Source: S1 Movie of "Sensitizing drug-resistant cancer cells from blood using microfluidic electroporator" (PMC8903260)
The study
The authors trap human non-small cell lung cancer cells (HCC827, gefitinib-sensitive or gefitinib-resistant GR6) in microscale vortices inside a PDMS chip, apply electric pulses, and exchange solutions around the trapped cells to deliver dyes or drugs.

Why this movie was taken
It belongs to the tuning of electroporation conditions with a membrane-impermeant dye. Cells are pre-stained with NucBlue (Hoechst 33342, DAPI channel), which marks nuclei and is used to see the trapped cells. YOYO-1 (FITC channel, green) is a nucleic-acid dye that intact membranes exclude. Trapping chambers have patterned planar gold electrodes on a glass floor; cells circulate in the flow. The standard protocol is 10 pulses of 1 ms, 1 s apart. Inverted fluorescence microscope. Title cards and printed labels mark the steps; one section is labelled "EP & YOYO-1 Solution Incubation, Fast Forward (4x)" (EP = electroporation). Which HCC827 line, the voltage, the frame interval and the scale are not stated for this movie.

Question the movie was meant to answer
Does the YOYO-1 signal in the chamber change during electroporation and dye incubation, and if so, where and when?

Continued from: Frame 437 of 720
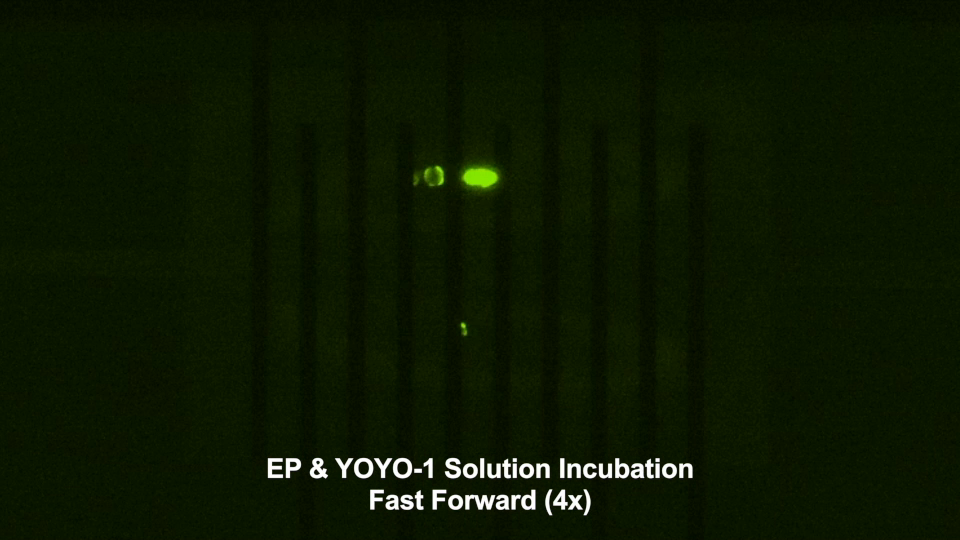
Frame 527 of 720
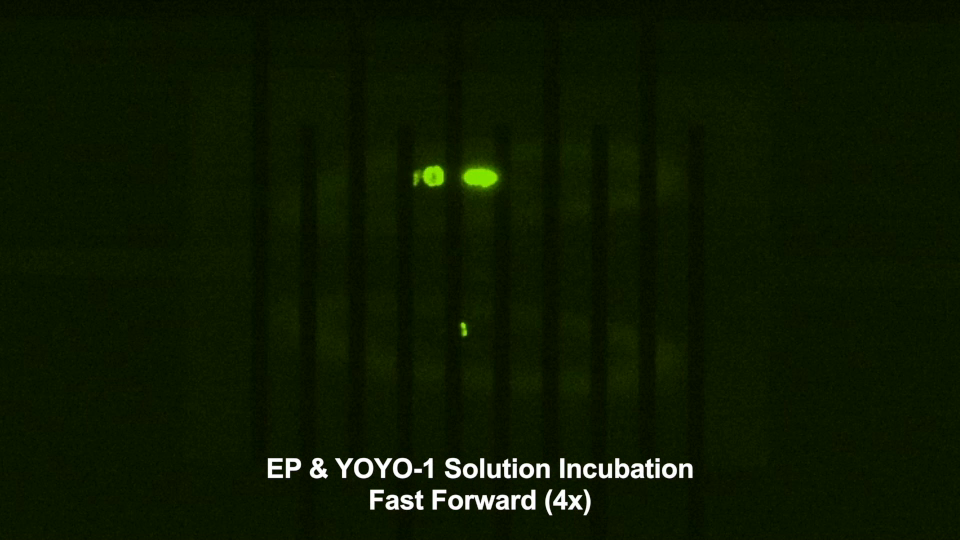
The circulating HCC827 cells are now accumulating YOYO-1. Bands strengthen along both orbits that Hoechst had marked, equally in the two vortices, and their signal about doubles over this interval at a nearly constant rate; the opaque electrodes interrupt the view. Because the signal follows the cells' paths while the central stream stays at background, it fits dye entering trapped cells and binding RNA and DNA better than free dye filling the chamber. The slow, smooth rise suggests continued entry and binding through membranes left permeable by electroporation, although no pulse is marked and there is no unpulsed control. The bands cannot show how many cells are stained, or whether their membranes will reseal.

Beside the old bright object, the ring-like body fills inward from its rim until its centre also glows, as expected if dye penetrates a leaky, stationary cell or small cluster. This structured filling makes the earlier idea of a cell circling at the vortex eye less likely. The paired spot in the lower vortex also stays fixed, so it is probably stuck too.

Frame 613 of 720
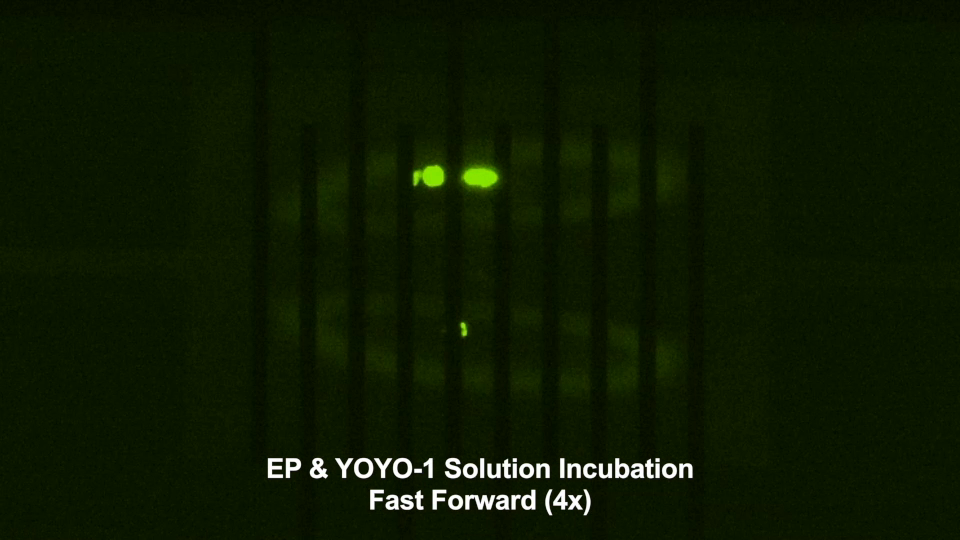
The circulating HCC827 cells keep gaining YOYO-1, and the faint bands of the previous note now join into nearly closed loops of similar strength along both orbits. The orbital signal grows by about two-fifths over this interval and has not levelled off, so dye is probably still crossing permeable membranes and binding RNA and DNA, although binding of dye already inside could contribute. The loops match the earlier Hoechst paths. The vortex cores also brighten, but less than the arms, as the Hoechst pattern predicts if some cells circulate there, while the main stream stays near background. This shows that stained cells are still held in the vortices, and argues against free dye or released nucleic acid as the main source. The signal cannot tell reversible poration from death, and blurred bands cannot be counted.

The stationary ring-like body has filled completely, as expected when dye reaches the interior of a leaky cell or cluster. Rim and centre are now both at the top of the recorded range, so a flat level would not prove that uptake has finished. The paired spot in the lower vortex stays fixed, which supports its being stuck.

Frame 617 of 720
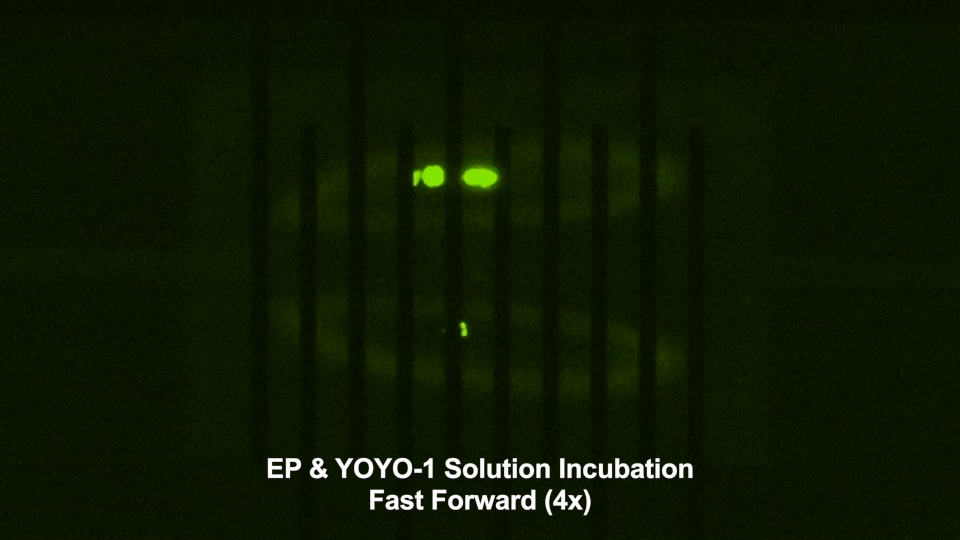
The HCC827 cells did not visibly change over this very short interval. The YOYO-1-positive cells stay on both orbits, and the small differences in signal along the loops are no larger than flicker, probably because slightly different numbers of stained cells pass during each exposure. Four frames are too few to show whether the slow dye uptake is continuing or levelling off, so this should not be read as a plateau.

Nor would a plateau by itself show that the membranes had resealed. In other work, YOYO-1 binds DNA very tightly and dissociates slowly, so a cell that has closed its pores keeps its signal, and uptake could also stop because binding sites or free dye run short.

The stuck bodies in the upper vortex and the paired spot in the lower one keep their places and outlines, with no sign of detachment or of stained nucleic acid streaming away.

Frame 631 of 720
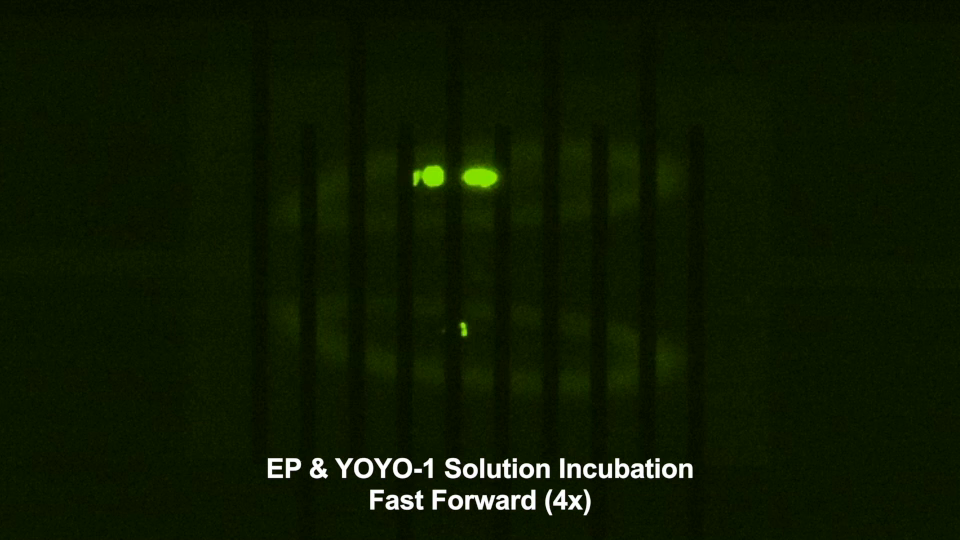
The HCC827 cells cannot be judged for further dye uptake here, because one exposure of the YOYO-1-positive orbits is held throughout. The unchanged loops therefore do not mean that uptake has slowed or that membranes have resealed.

Within that exposure, stained cells are still held on both orbits. Cells that had lysed or broken up would probably leave the orbits or shed stained nucleic acid into the main stream, yet the stream stays near background. This argues against widespread disintegration, but a dead cell that stays whole could circulate in the same way.

The stuck bodies near both vortex eyes look far brighter than the orbiting cells partly because their light is not spread along a path, so the contrast should not be read as a difference in dye uptake per cell.

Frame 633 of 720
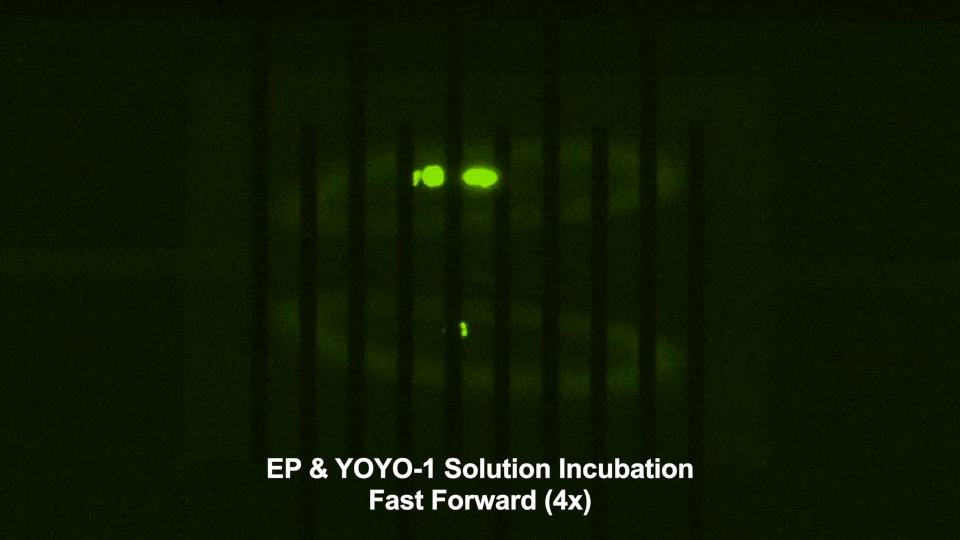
The HCC827 cells remain on both orbits in a new exposure, and their YOYO-1 signal is slightly higher. A single step of this size is no larger than the scatter between exposures, since each catches a different set of passing cells, so it cannot show by itself whether dye entry is continuing or slowing.

The stuck bodies in the upper vortex and the paired spot in the lower one keep their outlines, and a much fainter speck beside the paired spot also stays in place. It is probably a small stained fragment on the glass, because suspended material would be carried along by the flow. No new trail of stained nucleic acid appears in the main stream, so there is still no sign of widespread lysis.

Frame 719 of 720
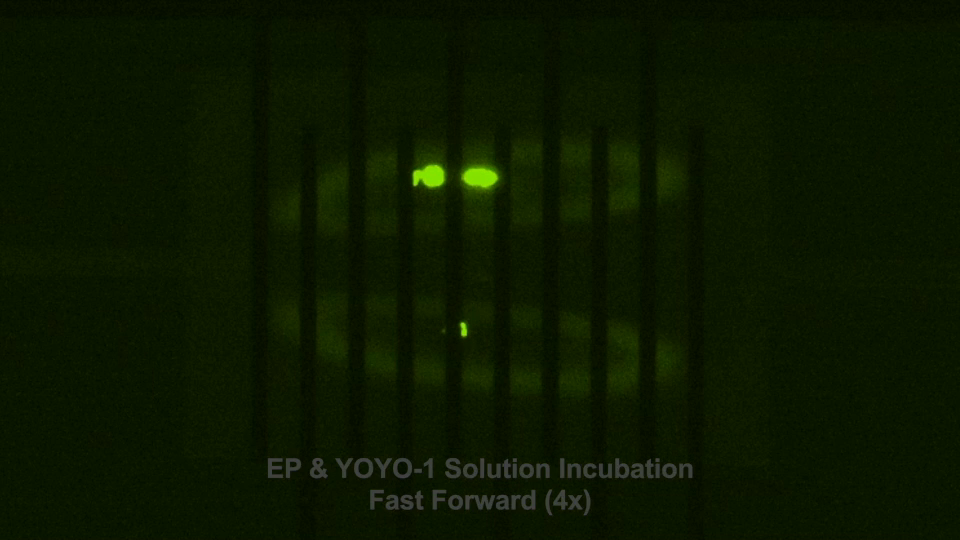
The HCC827 cells end the movie still trapped and still gaining YOYO-1. The orbital signal rises by about a quarter over this interval, well beyond the scatter between exposures, in both vortices. The rate is roughly four-fifths of that before frame 603, so uptake is slowing but has not stopped. Gradual pore resealing, falling free dye, filling of binding sites or some bleaching could each slow it, and the movie cannot separate them.

The small fragment beside the filled body in the upper vortex now appears joined to it, perhaps through further staining of the material between them, though glare could also bridge the gap. The lower paired spot stays in place and spreads slightly as its signal grows, so it too is probably still staining.

Overall, YOYO-1 signal rose during the labelled incubation along the cell orbits and in stuck bodies, while the main stream stayed near background. That supports delivery into trapped cells, but without a marked pulse, an unpulsed control or a viability readout it cannot prove reversible electroporation.

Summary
HCC827 cancer cells are held in two fluid vortices beside a main stream, so they can be pulsed and bathed in dye without leaving the chamber. Intact membranes exclude YOYO-1; permeable ones let it reach RNA and DNA, where it brightens. After the title card, Hoechst-marked nuclei occupy two closed orbits (frames 121–285), shown in just two held exposures that agree closely. When the view switches to YOYO-1 (frame 287), the orbits are dark and only one stationary body, already present in Hoechst, is bright. The treatment label appears by frame 307. From about 331 to 391, tiny specks line the electrode edges beside that body, probably bubbles marking the pulses. YOYO-1 signal is hinted at on the orbits at 377 and clear by 391, while a ring-like stationary body appears at 377. Orbital signal then climbs almost steadily, doubling between 437 and 527, forming nearly closed loops by 613 and still rising, somewhat more slowly, at 719. This fits dye entering trapped, permeable cells. Each fluorescence exposure is held for about 15 frames, so shorter comparisons often show no new data, and the labelled section runs at 4x.

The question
Yes: YOYO-1 signal rises in the chamber. It rises along both cell orbits, equally in the two vortices, and in a few stationary bodies. The orbital rise becomes measurable at about frames 377–391, together with the ring-like body, and continues to the end; its rate in the last hundred frames is about two-thirds of the early rate. The rise matches the Hoechst pattern, including weaker signal in the vortex cores, while the main stream and inlet stay near background, placing most of the mobile signal in circulating cells. Neither pulses nor dye arrival are marked. If the electrode specks mark the pulses, uptake begins during or just after them. Without an unpulsed control or viability readout, the movie cannot prove that electroporation caused uptake or that it was reversible.

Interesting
1. The electrode-edge specks may time the pulses. They span five exposures and vanish by 407. In the study's drug-electroporation movie, similar specks line the electrodes at each of ten evenly spaced events labelled as pulses; bubbles and electrolysis are known drawbacks of some pulse types in such devices (PMC5357946). Confidence is moderate. Bright-field imaging synchronised with the pulse generator would test it, and would show whether bubbles disturb the orbits.

2. The ring-like body fills from rim to centre, its rim reaching the recording's ceiling near 437 and its centre near 573–587. Dye may bind peripheral nucleic acid before reaching the interior of a leaky cell or cluster. Confidence is moderate for the filling and low for the mechanism. The lower paired spot behaves differently: faint signal shifts about until 421, then is compact and fixed at 437, so it probably stuck to the glass after staining began. Lower exposure and simultaneous Hoechst imaging would separate arrival from staining.

3. Stained cells occupy essentially their original orbits. Vortex trapping depends on cell size and probably deformability, so permeabilised cells may not swell or soften enough to change orbit. Confidence is moderate for the overlap and low for the interpretation, since blur hides small shifts. High-speed tracking of single-cell diameter and orbit, followed by viability tests, would check this.

